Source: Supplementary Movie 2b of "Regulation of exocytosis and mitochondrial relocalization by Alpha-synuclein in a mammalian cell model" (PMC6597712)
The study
The authors express human alpha-synuclein (a-syn) in RBL-2H3 mast cells and test what it does to stimulated exocytosis of recycling endosomes, used as a stand-in for synaptic vesicle release in neurons.

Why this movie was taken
It is the wild-type a-syn, low-expression condition, paired with an empty-plasmid control (Movie 2a, not shown here). Live RBL-2H3 cells were co-transfected with VAMP8-pHluorin and wild-type a-syn plasmid (5 µg in the movie legend; the methods give 12.5 µg for antigen experiments). Only VAMP8-pHluorin is seen (green): it marks recycling endosomes, is quenched in their mildly acidic interior and fluoresces at neutral pH, as when exposed to the outside medium. a-syn itself is not visible. Cells were sensitised with anti-DNP IgE; antigen (1 ng/ml DNP-BSA) was added at 20 s, and 50 mM NH4Cl at about 300 s to neutralise all compartments, as a reference for total reporter. Confocal, single panel, 175 frames. Printed clock starts at 0 s; the last label, "32 Sec + NH4Cl", seems to count from NH4Cl addition. Scale bar 20 µm.

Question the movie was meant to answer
Does VAMP8-pHluorin fluorescence change after antigen in cells expressing low a-syn, and how does any change compare with the level after NH4Cl?

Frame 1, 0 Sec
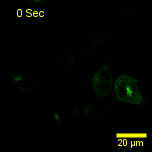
These RBL-2H3 mast cells are at rest, with IgE loaded on their FcεRI receptors but no antigen yet to crosslink it. In mast cells generally, crosslinking activates Lyn and Syk, and the resulting calcium and PKC signals drive vesicles to fuse with the plasma membrane through SNAREs. VAMP8 is one of these SNAREs, and its pHluorin tag sits in the vesicle lumen. Fusion would expose the tag to neutral medium and brighten it, while re-internalisation and re-acidification would dim it. α-Synuclein binds acidic, curved membranes and can interact with SNAREs, so the test is whether a low dose alters this stimulated release.

Most of the reporter is presumably quenched now, since many cells are barely visible. The brightest cell has a compact, intense patch beside a dark, probably nuclear, area, with weaker signal through its cytoplasm; its neighbour is diffusely dim, and a cell across the field has a similar compact patch. These patches probably mark pericentriolar recycling endosomes, which are only mildly acidic, or newly made reporter in the near-neutral ER and early Golgi. Cells may differ in expression or luminal pH, which only NH4Cl can help separate. α-Synuclein is not visible here, but RBL cells co-transfected this way were reported to take up both plasmids or neither, so cells showing the reporter probably carry it (PMC9775087).

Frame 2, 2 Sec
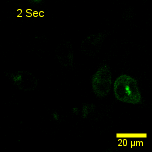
The cells are still unstimulated, and none shows a lasting gain in VAMP8-pHluorin that would suggest a burst of fusion. This gives a first measure of baseline variation ahead of antigen at 20 s.

The brightest cell looks rounder, having lost its angular upper corner and drawn in its pointed end, while its cytoplasmic signal stays about the same. Its juxtanuclear patch now resolves into two or three touching lumps, as expected if it is a cluster of separate endosomal or Golgi elements that shift along microtubules. RBL cells do ruffle and retract their edges at rest, but this is a large change for 2 s. Small patches in two other cells have dimmed at the same time, so a slight focus shift probably contributes, and I would not read the dimming as re-acidification. The neighbouring cell keeps its diffuse, weak signal, consistent with most of its reporter remaining quenched, or with low expression.

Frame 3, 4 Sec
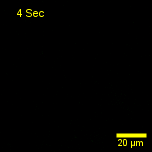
The cells have probably not changed. VAMP8-pHluorin has vanished from every cell at once, including the intense juxtanuclear patch, and biology cannot easily do this within about 2 s and before antigen. Quenching it all would need every compartment, near-neutral ER and any reporter on the cell surface included, to acidify together. In other cells, re-acidification of endocytosed vesicles takes seconds to tens of seconds and affects only those vesicles. Bleaching or lysis would hardly clear all cells so evenly and completely either. A loss of focus or of excitation is far more likely, so this frame says nothing about luminal pH or trafficking and should be left out of the baseline.

If focus was already drifting, the bright cell's rounding at 2 s was probably a different optical slice rather than edge retraction, and its patch's apparent lumps need not mean organelles had moved. Recovery of the same cells and patches would support this reading.

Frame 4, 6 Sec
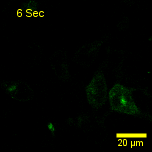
The cells are still at rest, and VAMP8-pHluorin is back in the same kinds of places: the bright cell's juxtanuclear patch, its cytoplasm and its diffusely dim neighbour. All the cells reappear displaced together by about 8 µm, so the sample moved while the signal was lost, and lost focus is a better explanation than lost excitation. Synchronous exocytosis would need a trigger, and should add reporter at the cell surface rather than restore the internal patches.

The bright cell tapers to a point again, so the rounding I described at 2 s was more likely a different optical slice than real retraction. Its patch lies beside a dark, probably nuclear, region, with fainter grains through the cytoplasm that may be small vesicles or ER. Two other cells show compact patches with little signal elsewhere, one with a faint outline that could be surface VAMP8 or thin peripheral cytoplasm. The smaller cell's patch is about twice as bright as at 0 s while the bright cell's overall signal is unchanged, so a small patch's brightness depends strongly on the slice. Reporter brightness therefore differs between compartments as well as cells, although NH4Cl is needed to tell luminal pH from abundance.

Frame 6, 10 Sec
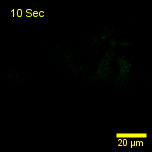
The cells are most likely still at rest, and the near-complete loss of VAMP8-pHluorin gives no evidence of fusion or re-acidification. Only faint, blurred remnants of several cells remain, displaced by roughly 10-20 µm within about 2 s. RBL cells crawl far too slowly for that, typically micrometres per minute, so the sample or focal plane probably moved. Lost focus is again likelier than lost excitation.

At 8 s the bright cell was rounded again, with its juxtanuclear patch drawn out as a streak between two dark spaces, probably nuclear lobes or two nuclei, while a compact patch in another cell had almost vanished. The shape has gone from tapered to rounded to nearly lost twice, suggesting sampling at different heights: perhaps the spread base, then the rounder cell body. The patch's changing shape may therefore be one Golgi or recycling-endosome cluster cut at different levels. Brightening after antigen will mean little unless the same slice of each cell is compared.

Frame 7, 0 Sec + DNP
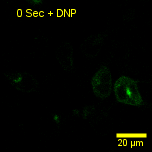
The cells are only now meeting antigen, so this frame is best read as the starting state rather than a response. DNP-BSA must first crosslink IgE-bound FcεRI, and in other RBL experiments calcium signalling and secretion usually lag by tens of seconds to minutes, especially at low antigen doses. VAMP8-pHluorin has returned in several separated cells together, as it did at 6 s, mostly in internal patches, which fits restored focus and position rather than synchronous fusion.

The bright cell again tapers to a point, with an elongated patch beside a dark, probably nuclear, space and a smaller patch on the space's other side. A recycling-endosome or Golgi cluster partly wrapping the nucleus would look like this. Its neighbour shows grainy signal on one side of its own dark space. Both cells have a faint rim, which could be surface VAMP8 or thin peripheral cytoplasm; a sustained gain there would be better evidence of exocytosis than a brighter patch.

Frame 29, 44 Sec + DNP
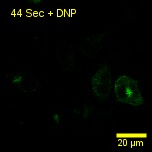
The cells have not visibly answered antigen by 44 s: VAMP8-pHluorin shows no sustained gain along the rim or through the cytoplasm of any of them, and the neighbour holds its level. The bright cell's rim is no brighter overall, although a small spot now shows intermittently at its upper edge, so net delivery of reporter to the surface is not evident. FcεRI signalling may still be building at this low dose, or fusion may be sparse and balanced by re-internalisation. Low α-synuclein could also restrain release, but only the control can test that.

The juxtanuclear patches stay put while changing form: the bright cell's streak becomes broader and branched, and the patch in the distant cell also spreads slightly. Both gain about a tenth in brightness. This is probably tubules and vesicles rearranging within an anchored Golgi or recycling-endosome cluster, though small focus shifts could contribute. Cell outlines hold steady throughout, supporting the view that the pre-antigen shape changes came from focus or position, and making this a better reference for later change.

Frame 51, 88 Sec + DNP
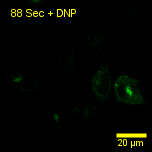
The cells still show no general exocytic response 88 s after antigen: VAMP8-pHluorin rises neither along their rims nor through their cytoplasm, and the neighbour stays dim and grainy. Any fusion across the population is too sparse, or too well balanced by re-internalisation, to see here. The FcεRI signal may also still be weak or building at this dose, so this cannot yet be credited to α-synuclein.

There are two local candidates at the bright cell's edge. A punctum facing its neighbour stands out by 66 s and is present again at 88 s, though less distinct at 80 s; it lies next to the smaller patch across the nuclear space, so it may be part of the same endosome group reaching the edge. A second, at the upper edge, recurs in nearly the same place. Reporter released by full fusion would be expected to spread into the membrane within seconds, so recurrence at one spot suggests a retained VAMP8 cluster, repeated fusion or simply a near-neutral endosome beneath the membrane. Spots near the noise cannot decide.

The bright cell's juxtanuclear patch returns from its branched form to a longer streak in the same place, as expected if its tubules and vesicles shift around a fixed centre.

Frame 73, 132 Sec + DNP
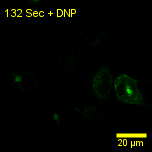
The cells still show no net exocytic response more than two minutes after antigen: VAMP8-pHluorin gains neither along their rims nor in their cytoplasm. The neighbour and the faint cells hold their starting levels to within a few per cent, so neither re-acidification nor bleaching is hiding a response. In the study's empty-plasmid control recording, cells given the same antigen begin to brighten along their whole outline at about 70-115 s and are half-way up by about 95-135 s. A simple signalling lag is therefore becoming an uncomfortable explanation, while restraint by α-synuclein or a weak response in this dish remain possible.

The bright cell's two edge puncta, at its upper edge and facing its neighbour, still recur, the second more weakly than at 66-110 s. With no lasting gain in the surrounding membrane, they do not establish fusion; near-neutral endosomes under the membrane would look the same.

The juxtanuclear patches keep their places, and the distant cell's becomes rounder and about a fifth brighter than at 0 s. Because its rim does not follow, this is more likely vesicles gathering in the cluster, a small rise in luminal pH or a slight slice change than delivery to the surface.

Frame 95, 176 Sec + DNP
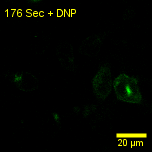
The cells still show no net exocytic response almost three minutes after antigen: VAMP8-pHluorin gains neither along their rims nor in their cytoplasm, and the neighbour stays dim and grainy. Spots at the bright cell's edge come and go without brightening the membrane around them, so they do not establish fusion. Release may be very low at this antigen dose or restrained by α-synuclein, but this movie alone cannot tell which.

The bright cell's tapered end becomes blunter, drawing in by about a micrometre, mostly after 160 s. This is slow enough for actin-driven edge retraction, and the other outlines hold steady, so focus alone is a weaker explanation; resting cells also do this, so I would not call it an antigen response.

Its juxtanuclear patch narrows into a streak, while a fainter patch across the nuclear space becomes more distinct. The distant cell's patch turns irregular again. These endosomal or Golgi elements are probably still rearranging in place, with no sign of moving en masse to the surface.

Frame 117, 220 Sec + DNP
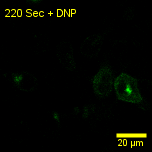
The cells still show no net exocytic response at 220 s: VAMP8-pHluorin makes no sustained gain along their rims or in their cytoplasm, and the faint cells stay near the noise. Surface delivery is therefore either sparse or matched by retrieval. A large quenched reserve may remain in these endosomes, which NH4Cl should soon reveal; without it, low release and low reporter look alike.

The bright cell's blunted end has become pointed again, with a very faint process trailing beyond it, while its opposite shoulder has flattened. The retraction I described at 176 s was therefore not lasting; the edge probably protrudes and withdraws through actin turnover, or a thin tail has re-entered the optical slice. Its juxtanuclear streak broadens at one end from about 206 s, and the patch across the nuclear space fades, while the distant cell's patch only fluctuates in shape. This fits continued remodelling of an anchored endosomal or Golgi cluster, not its discharge.

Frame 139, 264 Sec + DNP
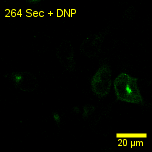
The cells remain without a net exocytic response more than four minutes after antigen, close to the end of the antigen phase. VAMP8-pHluorin gains neither along their rims nor through their cytoplasm, so any release is too sparse or too well balanced by retrieval to see. This is now effectively the reference against which NH4Cl can show how much quenched reporter was held back.

The bright cell pushes its flattened shoulder out into a small corner, visible by about 242 s and kept since, while the faint process beyond its pointed end fades. Such local edge turnover is probably actin-driven and need not involve secretion. The punctum at its upper edge, which recurred from early in the antigen phase and was lost from about 210 s, is back at 250 s and clearer at 264 s. The membrane around it does not brighten, so a near-neutral endosome held near one place fits at least as well as a fusion site.

Its juxtanuclear cluster and the distant cell's draw into more compact forms without leaving their places, again remodelling rather than discharging. The distant cluster is about a quarter brighter than at 0 s, which its gathering into a tighter form may explain.

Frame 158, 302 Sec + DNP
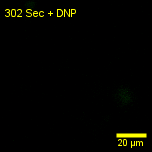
The cells reached 300 s after antigen without a net exocytic response, and the abrupt loss of VAMP8-pHluorin by 302 s is not evidence of re-acidification. Until then the bright cell's cytoplasm and rim and the neighbour stayed at their starting levels. The distant cell's juxtanuclear patch had crept up by about a third and that whole cell by about a fifth, with no sustained gain at its rim, so this is not clear surface delivery. NH4Cl, due about now, should brighten the cells: NH3 enters acidic compartments, takes up protons and unquenches the tag. Instead, only a blurred remnant of the bright cell is left, shifted by a few micrometres, so focus was probably lost, perhaps as NH4Cl was added. This frame cannot serve as the antigen endpoint; 300 s is the better reference.

The punctum at the bright cell's upper edge recurs through most of 264-300 s, with no brightening of the surrounding membrane. A retained VAMP8 cluster or docked near-neutral endosome fits better than one full fusion event. The juxtanuclear cluster keeps its place, and the shoulder corner softens and returns, so it was less stable than I suggested.

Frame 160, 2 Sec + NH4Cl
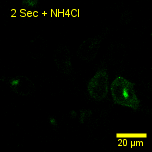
The cells have probably not yet been neutralised to any large extent: VAMP8-pHluorin is back in its familiar places, in the bright cell's juxtanuclear patch, its dim neighbour and the distant cell's patch. This return undoes the loss at 302 s and so fits regained focus, as suspected. NH3 crosses membranes within seconds, but it must first mix into the medium, so a full unquenching may still be coming.

Between 0 and 2 s, the bright cell's blunt end becomes tapered, its long streak shortens and a small patch in another cell strengthens, while the neighbour barely changes. Grains in a few faint cells become slightly clearer. Early neutralisation could contribute, but a settling optical slice explains the mixture better.

The bright cell's upper-edge punctum is sharp again at 2 s, with a weaker one along the edge facing its neighbour. The upper one predates NH4Cl, which favours a retained VAMP8 cluster or near-neutral endosome, though unquenching may now add to it.

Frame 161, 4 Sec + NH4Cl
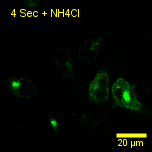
The cells are now probably being neutralised: VAMP8-pHluorin brightens within about 2 s in most of them, the first broad gain of the movie. NH3 entering acidic compartments and binding protons would unquench reporter already there, without needing fusion. The juxtanuclear patches of the bright cell, the distant cell and the small cell below gain the most signal. The neighbour and two faint cells also reveal juxtanuclear clusters, so much of their reporter was held quenched inside.

This favours mildly acidic recycling endosomes or trans-Golgi over ER as the main content of these patches, which I had left open. Cytoplasm and rims also rise, roughly two- to three-fold from a lower start, so small peripheral vesicles are probably unquenching together with the central clusters rather than after them.

All cells shift by about a micrometre or two, and one faint structure below the neighbour does not brighten, so a new optical slice contributes, most of all in the small lower patch. It may also explain why the bright cell's upper-edge punctum disappears, since neutralisation should not dim it. The contrast with the flat antigen phase suggests little of this reserve had reached the surface.

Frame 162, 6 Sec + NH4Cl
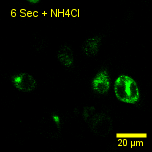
The cells are now revealing quenched VAMP8-pHluorin well beyond their juxtanuclear clusters, most likely because NH3 has neutralised small peripheral vesicles too. These may be endosomes or secretory granules, since the reporter sits in both in RBL cells (PMC4133723). The bright cell's edge becomes a beaded ring and its cytoplasm brightens, while the neighbour and two faint cells fill with grains. Surface reporter already sits at neutral pH, so this gain should come from vesicles beneath the membrane, not from fusion. The vesicle pool was therefore probably present near the edge during the flat antigen phase, which argues against missing reporter as the reason for that flatness.

The bright cell has lost its taper, and other outlines shrink and shift with it, so a higher optical slice is likelier than contraction within 2 s. That slice again shows two dark spaces, probably nuclear lobes or two nuclei, flanking a long streak, as at 8 s before antigen. The focus change inflates or hides some gains, and the distant patch even dims, but the same rounding at 2 s before antigen brought no such cytoplasmic rise, so neutralisation probably dominates.

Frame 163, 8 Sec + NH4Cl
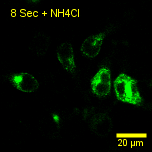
The cells now show VAMP8-pHluorin neutralised across most of their endosomal pool, and the evidence is cleaner than at 6 s. The bright cell has its tapered end back, so its slice is closer to that of the antigen phase, yet its cytoplasm and the neighbour are about five times brighter than they were then. The return of the taper within 2 s also supports a focus change rather than contraction at 6 s.

The neighbour resolves into a juxtanuclear cluster pressed against dark, probably nuclear, spaces, with grains out to its edge. This cell was therefore dim largely because its reporter was quenched, not because it lacked reporter. The distant cell and two faint cells gain thin, beaded rims, probably neutralised vesicles beneath the membrane plus some surface VAMP8 brought into focus. A further cell below the neighbour, close to the noise throughout the antigen phase, is emerging as a faint ring.

The small lower cell's patch stays close to its 4 s level, but it has swung with focus all along, so its luminal pH cannot be read from this. The bright cell's cluster looks saturated, which would understate its reserve.

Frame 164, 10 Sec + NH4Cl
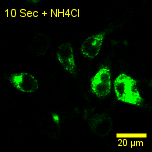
The cells are still being neutralised at 10 s, so I was early in calling most of the endosomal pool neutralised at 8 s. VAMP8-pHluorin rises again in nearly every cell while outlines and nuclear spaces hold their places, making this the cleanest step so far for unquenching rather than a focus change. NH4Cl is probably still mixing in, with NH3 consuming protons against luminal buffering and the V-ATPase.

The neighbour gains about a third: its juxtanuclear cluster merges with the surrounding grains into one near-saturated mass, and the bright cell's cytoplasm also saturates around its streak. This merging is probably blur and clipping of crowded vesicles, not organelle fusion. The two fainter cells gain about half in both their clusters and beaded rims, so central and peripheral vesicles are unquenching together. The ring-shaped cell below the neighbour also keeps rising.

The small lower cell's patch rises by about a quarter, so it too was still unquenching, unless the slice moved closer to it. Saturation now makes the bright cell's total reporter only a minimum estimate.

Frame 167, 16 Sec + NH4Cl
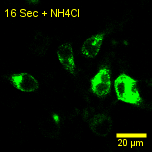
The cells are approaching a plateau of neutralisation: VAMP8-pHluorin now climbs much more slowly than during the first 10 s. The two fainter cells are the best guide because they are not saturated; they gain only about another tenth, nearly all by 12 s, and then hold. NH3 entry has probably nearly outrun V-ATPase acidification in their endosomes. The ring-shaped cell below the neighbour lags behind, still gaining more than a quarter, either because its vesicles unquench late or because it is coming into the slice. The bright cell still fills in around its nuclear spaces, and clipping hides any further gain in the brightest clusters.

A punctum grows distinct just inside the rim of the upper faint cell. With luminal pH largely neutralised, fusion should no longer brighten a vesicle much, so this is more likely an endosome moving or entering the optical slice. The neighbour's two dark spaces are now separated by a thin band of signal, probably endosomes lying between nuclear lobes or two nuclei.

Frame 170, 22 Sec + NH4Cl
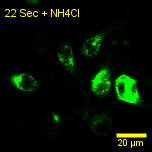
The cells have most likely reached the neutralisation plateau, because VAMP8-pHluorin no longer rises overall between 16 and 22 s. Several outlines draw in, from a few per cent to a tenth of their area, beaded rims thin, and in the neighbour and the upper faint cell grains appear over areas that were dark and probably nuclear. An optical slice creeping toward the cell tops would do all of this; real rounding of the cells in NH4Cl cannot be excluded. Most cells, the distant cell's cluster and the small lower cell's patch dim slightly in one step between 20 and 22 s, which fits a small focus jump better than re-acidification or bleaching. The plateau is therefore a usable reference only for unsaturated cells, and only if the slice is matched. The ring-shaped cell below the neighbour still rises, so neutralisation may not be quite complete there, or it is coming into the slice.

The upper faint cell's punctum opens into a loose group of grains from 18 s, so I was probably wrong to treat it as one endosome. The neighbour's peripheral grains look coarser, and the band between its nuclear spaces thickens. Weak bases can swell acidic compartments in other cells, but the changing slice explains this just as well.

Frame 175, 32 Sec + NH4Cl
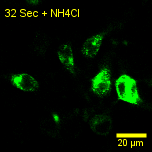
The cells hold the neutralisation plateau to the end of the movie: between 22 and 32 s VAMP8-pHluorin shows no sustained rise or fall across the field, as expected if NH4Cl keeps endosomal pH near neutral against the V-ATPase. The small lower cell's patch partly regains its brightness, so its dip at 22 s was more likely focus than re-acidification. The neighbour's peripheral grains flicker without growing steadily, which weakens my suggestion of swelling. The upper faint cell's juxtanuclear cluster becomes more compact, so endosomes are probably still rearranging despite neutral pH.

Taken together, these cells kept a large quenched VAMP8 reserve through five minutes of antigen: the antigen-phase gain is at most about 2% of the rise that NH4Cl brings in any of the larger cells. In the study's empty-plasmid control recording, antigen alone lights up the cell outlines and reaches about 30-40% of that rise. The difference is what restraint of fusion by low α-synuclein would give, and low levels were reported to inhibit this release (PMC9775087). One recording of each cannot exclude a weakly responding dish, or sparse fusion balanced by retrieval. Clipping and focus shifts make the NH4Cl reference approximate, and a minimum in the brightest cells.

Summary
In these IgE-loaded mast cells, antigen crosslinks FcεRI, which in mast cells generally leads to SNARE-driven vesicle fusion. VAMP8-pHluorin would brighten on fusion and dim when vesicles are retrieved and re-acidify. At rest, most cells were nearly dark, with signal mainly in juxtanuclear patches. Losses of signal at 4 and 10 s, before antigen, and at 302 s were almost certainly focus or position changes.

From 0 to 300 s after antigen, the cells showed no sustained gain at their rims or in their cytoplasm, and no bleaching that could hide one. Juxtanuclear clusters remodelled in place; the distant cell's brightened slowly, by about a third, without its rim following. The bright cell's edge shifted slightly, probably through actin turnover.

NH4Cl then exposed a reserve. Clusters, cytoplasm and rims all brightened by 4 s, most of the rise was over by about 12 s, and a plateau held to 32 s. NH3 probably neutralised vesicles that had stayed acidic, revealing reporter in cells previously near the noise. These compartments were therefore loaded with VAMP8 throughout the antigen phase but made no visible net transfer to the surface.

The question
VAMP8-pHluorin barely changed after antigen: the neighbour stayed level, the bright cell gained a few per cent, and the distant cell about a fifth, mostly in its juxtanuclear patch. After NH4Cl the bright cell rose at least five-fold, the neighbour nearly eight-fold, and the two faint upper cells well over ten-fold. In each of these larger cells the antigen-phase gain was at most about 2% of the NH4Cl rise.

In the empty-plasmid control recording, the same measure gives a rise of about 3.5-fold along the cell outlines, starting about 70-115 s after antigen and reaching about 30-40% of the NH4Cl rise. The contrast fits inhibition of release by low α-synuclein, which a later study of the same cells also describes (PMC9775087).

The ratios are approximate, because the brightest cells clip and focus shifts, most obviously at 6 s. Sparse fusion balanced by retrieval could be missed, α-synuclein itself is not seen, and one movie of each condition cannot show how much dishes vary.

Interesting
1. Resting brightness poorly predicts the hidden reserve. The two faint upper cells and a ring-shaped cell near the neighbour emerge from near the noise after NH4Cl, and the ring-shaped cell keeps rising to about 24 s. Luminal pH or the mix of endosomes and more acidic granules may differ between cells (moderately sure; focus contributes). Co-tagging VAMP8 with a pH-insensitive fluorophore, with Golgi, Rab11 and granule markers, would test this.

2. A punctum at the bright cell's upper edge recurs from about 24 to 200 s and again from about 250 to 300 s without brightening the nearby membrane. It could be a retained VAMP8 cluster, repeated fusion or a near-neutral docked endosome (low confidence). TIRF imaging with brief external acid would tell surface reporter from internal.

3. Two dark spaces flank the bright cell's dense streak, visible at 8 s before antigen as well as after NH4Cl, and the neighbour has a similar pair. Endosomes may gather between nuclear lobes or two nuclei, perhaps around a centrosome (fairly sure of the arrangement, unsure of the cause). DNA, centrosome and Golgi labels, then nocodazole, would test this.

